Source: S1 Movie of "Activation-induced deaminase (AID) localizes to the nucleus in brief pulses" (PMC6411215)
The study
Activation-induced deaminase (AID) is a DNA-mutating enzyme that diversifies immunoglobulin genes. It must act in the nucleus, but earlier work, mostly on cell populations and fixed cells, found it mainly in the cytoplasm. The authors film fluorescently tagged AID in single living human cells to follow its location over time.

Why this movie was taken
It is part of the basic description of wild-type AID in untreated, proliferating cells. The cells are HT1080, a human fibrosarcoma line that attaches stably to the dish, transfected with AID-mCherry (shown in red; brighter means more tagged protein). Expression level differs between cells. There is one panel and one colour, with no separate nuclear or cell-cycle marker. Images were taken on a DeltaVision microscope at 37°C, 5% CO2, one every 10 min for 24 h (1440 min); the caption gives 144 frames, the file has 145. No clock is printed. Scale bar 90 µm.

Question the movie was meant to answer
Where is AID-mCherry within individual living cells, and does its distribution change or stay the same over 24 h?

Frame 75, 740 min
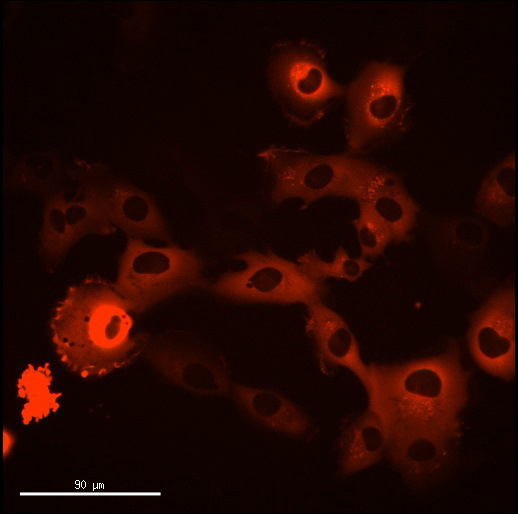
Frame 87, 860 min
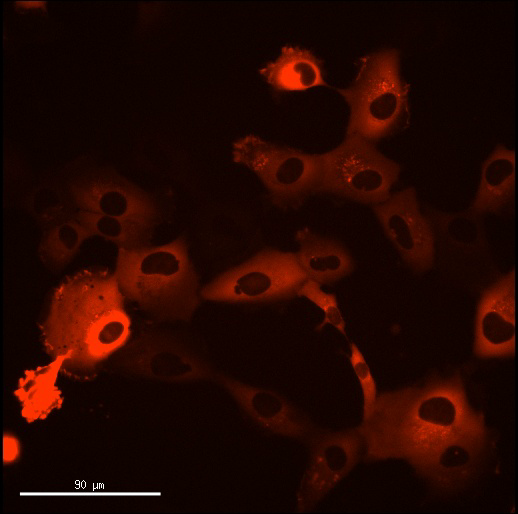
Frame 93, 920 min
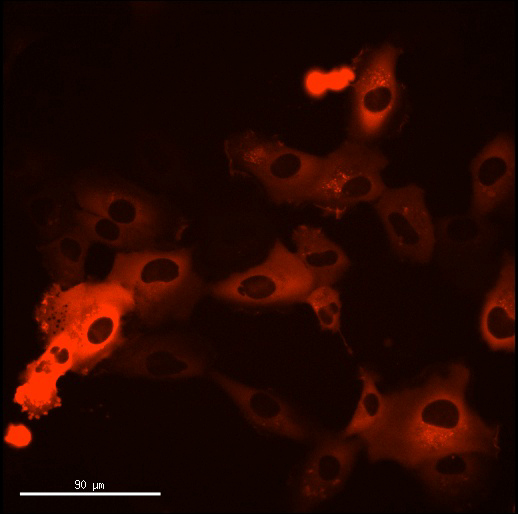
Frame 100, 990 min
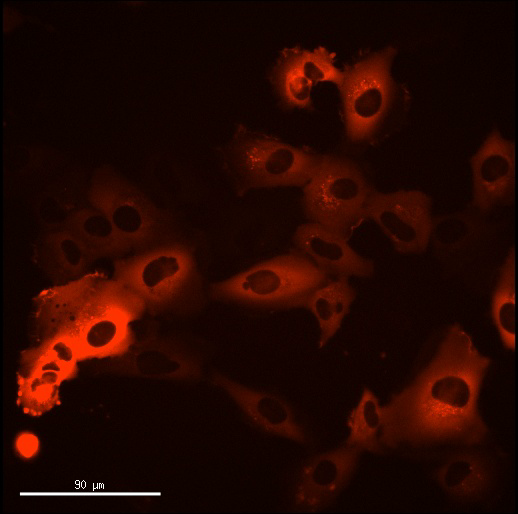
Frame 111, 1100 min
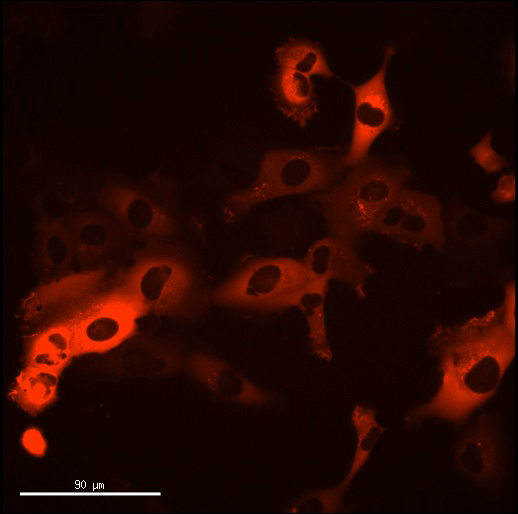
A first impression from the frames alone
One interphase nucleus repeatedly fills with AID-mCherry and clears within minutes, as brief, near-complete episodes. Frames: the dark nucleus reaches about cytoplasmic level or slightly above at about 580-590, 680, 720, 770, 820 and 870-880 min, with weaker episodes at 1010-1020 and 1050 and a slower one at 1120-1140. It clears in 10-30 min each time without rounding or division. Several gaps are only 40-60 min, but a long quiet gap follows 880 min, so this is not a clock. Knowledge: AID shuttles by import and CRM1 export; envelope rupture also lets proteins mix. Inference: a switch-like transport change or rupture and repair. Signal above cytoplasmic level would favour active import or nuclear binding over passive mixing, although cell thickness over the nucleus could mimic a small excess. Population or fixed-cell imaging would average this into 'mostly cytoplasmic'.

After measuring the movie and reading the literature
Some AID pulses look like nuclear envelope leaks
One nucleus really does fill with the DNA-mutating enzyme AID and clear again many times, as the source paper already reports, and in two-colour companion movies a nuclear protein leaks out as AID enters in three of the four pulsing cells that could be checked, so some of these 'pulses' may be brief breaks in the nuclear envelope.

The main limit comes first: the named cell carries one colour, and the paper has no inert nuclear reporter or mCherry-alone movie, so the cause of its pulses is untested.

What is seen is solid. In a spread, non-dividing daughter cell, nuclear AID-mCherry rises from about a third of cytoplasmic level to 0.85-1.16 of it within one 10-min frame, seven times between 580 and 1140 min, with weaker episodes between, and falls again in 10-30 min (images). The sister nucleus stays dark at five of five checked peaks and pulses at other times, so this is not focus.

It is also the headline of the source paper. Fig 1A Cell 2 is this cell's first episode; Fig 2 and S1 Table count 138 pulses in 36 of 289 cells. The observation is not new.

The first reader left open a transport switch or envelope rupture. The two-colour movies bear on that. Thirteen visually genuine AID-GFP onset steps in four cells could be measured. Nuclear mKO2-CDT1 fell to 0.57-0.90 of its previous value in eight steps, in three of four cells, against a control 1st percentile of 0.92, with red haze in the cytoplasm. Fig 1B Cell 1 shows the same dip. The authors report that nuclear AID-F193A falls as AID-GFP rises in 94% of 31 events. Two-way exchange is what a hole would give. Wild-type HT1080 ruptures recover with a half-time of 23±35 min, near the 27-min pulse.

Much counts against a general claim. Fig 1B Cell 2 loses no CDT1 in two of two pulses. Another strong entry lost only 5%. AID-GFP sometimes clearly exceeds the cytoplasm (N/C to 1.9), which mixing alone does not explain. P53-GFP shows no clear drop at most pulses in Fig 6A. Over all ten automatic tracks, before false ones were removed by eye, CDT1 loss per track is not significant (p=0.65), though the cytoplasmic rise is (p=0.003). My F193A analysis was mixed: N/C fell in 7 of 10 onsets but nuclear signal in only 5. The bud on the named nucleus came after, not before, the second pulse, whereas blebs usually precede rupture.

I judge rupture about 75% likely for some pulses and about 50% for most; AID-specific transport about 30% as the main cause. The paper never mentions rupture, and I found no paper linking it to AID pulses; the correction could not be read.

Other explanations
1. AID-specific regulated import/export pulse (the paper's view), about 30% as the main cause. For: 1 of 4 cells with no CDT1 loss in 2 of 2 pulses; N/C above 1; no clear P53-GFP drop; AID shuttles via CRM1. Against: outward CDT1 loss in 3 of 4 cells; export-defective F193A leaves as AID enters; no inert control. 2. Mixture, ruptures in some cells and import in others: fits the 3-of-4 split best on its face; cannot be excluded and overlaps with the narrow rupture claim. 3. Rupture followed by nuclear binding or slow export of AID: would reconcile N/C above 1 with leak; untested. 4. Defocus or cytoplasm over the nucleus, under 5%: sister stays dark at 5 of 5 checked peaks; CDT1 haze fills the cell outline. May contribute to the blur at f59. 5. GFP-to-red crosstalk: would raise nuclear red, not lower it; but a small part of the faint haze could be incomplete unmixing. 6. Abortive mitosis: no rounding or division. 7. Phototoxicity or overexpression as an upstream trigger: untested.

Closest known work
Nearest on the phenomenon: PMC6411215 (opened), same cell, read as regulated pulsing; rupture not considered. Nearest on mechanism: PMC4962089 (passages opened), repeated NE ruptures in LMNA-knockout MEF and HT1080 and in wild-type HT1080 controls, called from a >20% drop in nuclear NLS signal, up to 15 per MEF cell, wild-type HT1080 recovery half-time 23±35 min; no AID. PMC13761373 (passages opened): in >80% of resolvable cases blebs precede rupture; blebbed nuclei rupture repeatedly; HT1080 blebs last about 13 h. Here the bud was seen AFTER the second pulse, the less common order. PMC11988277 (passages opened): 4% baseline HT1080 blebbing, below the paper's 12.4% pulsing cells (different measures). PMC8657813, PMC8750110: abstracts only. Left as new: only the link, that CDT1 leaves during some published AID pulses; no paper making it was found.

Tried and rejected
Automatic dark-nucleus tracking in S1 failed; replaced by hand seeds. First CDT1 onset list included false cases; filtered, yet 5 of the 10 remaining tracks still proved false by eye and 1 doubtful. The step-level p values (CDT1 0.014; haze 8e-6) treat steps of one cell as independent and should not be relied on; per track they are 0.65 and 0.003. S10 F193A: the loose filter gave 186 mostly spurious onsets and no mean effect (nuclear F193A 1.03); the strict filter gave 10 onsets: F193A N/C fell (0.69-0.92) in 7, was unchanged in 1, rose in 2; nuclear F193A itself fell in only 5 of 10, by 3-8%, and the script stopped before control statistics. So I did not independently reproduce the paper's 94%. Not opened: H56A, F193A-only, Ramos and P53 movies.

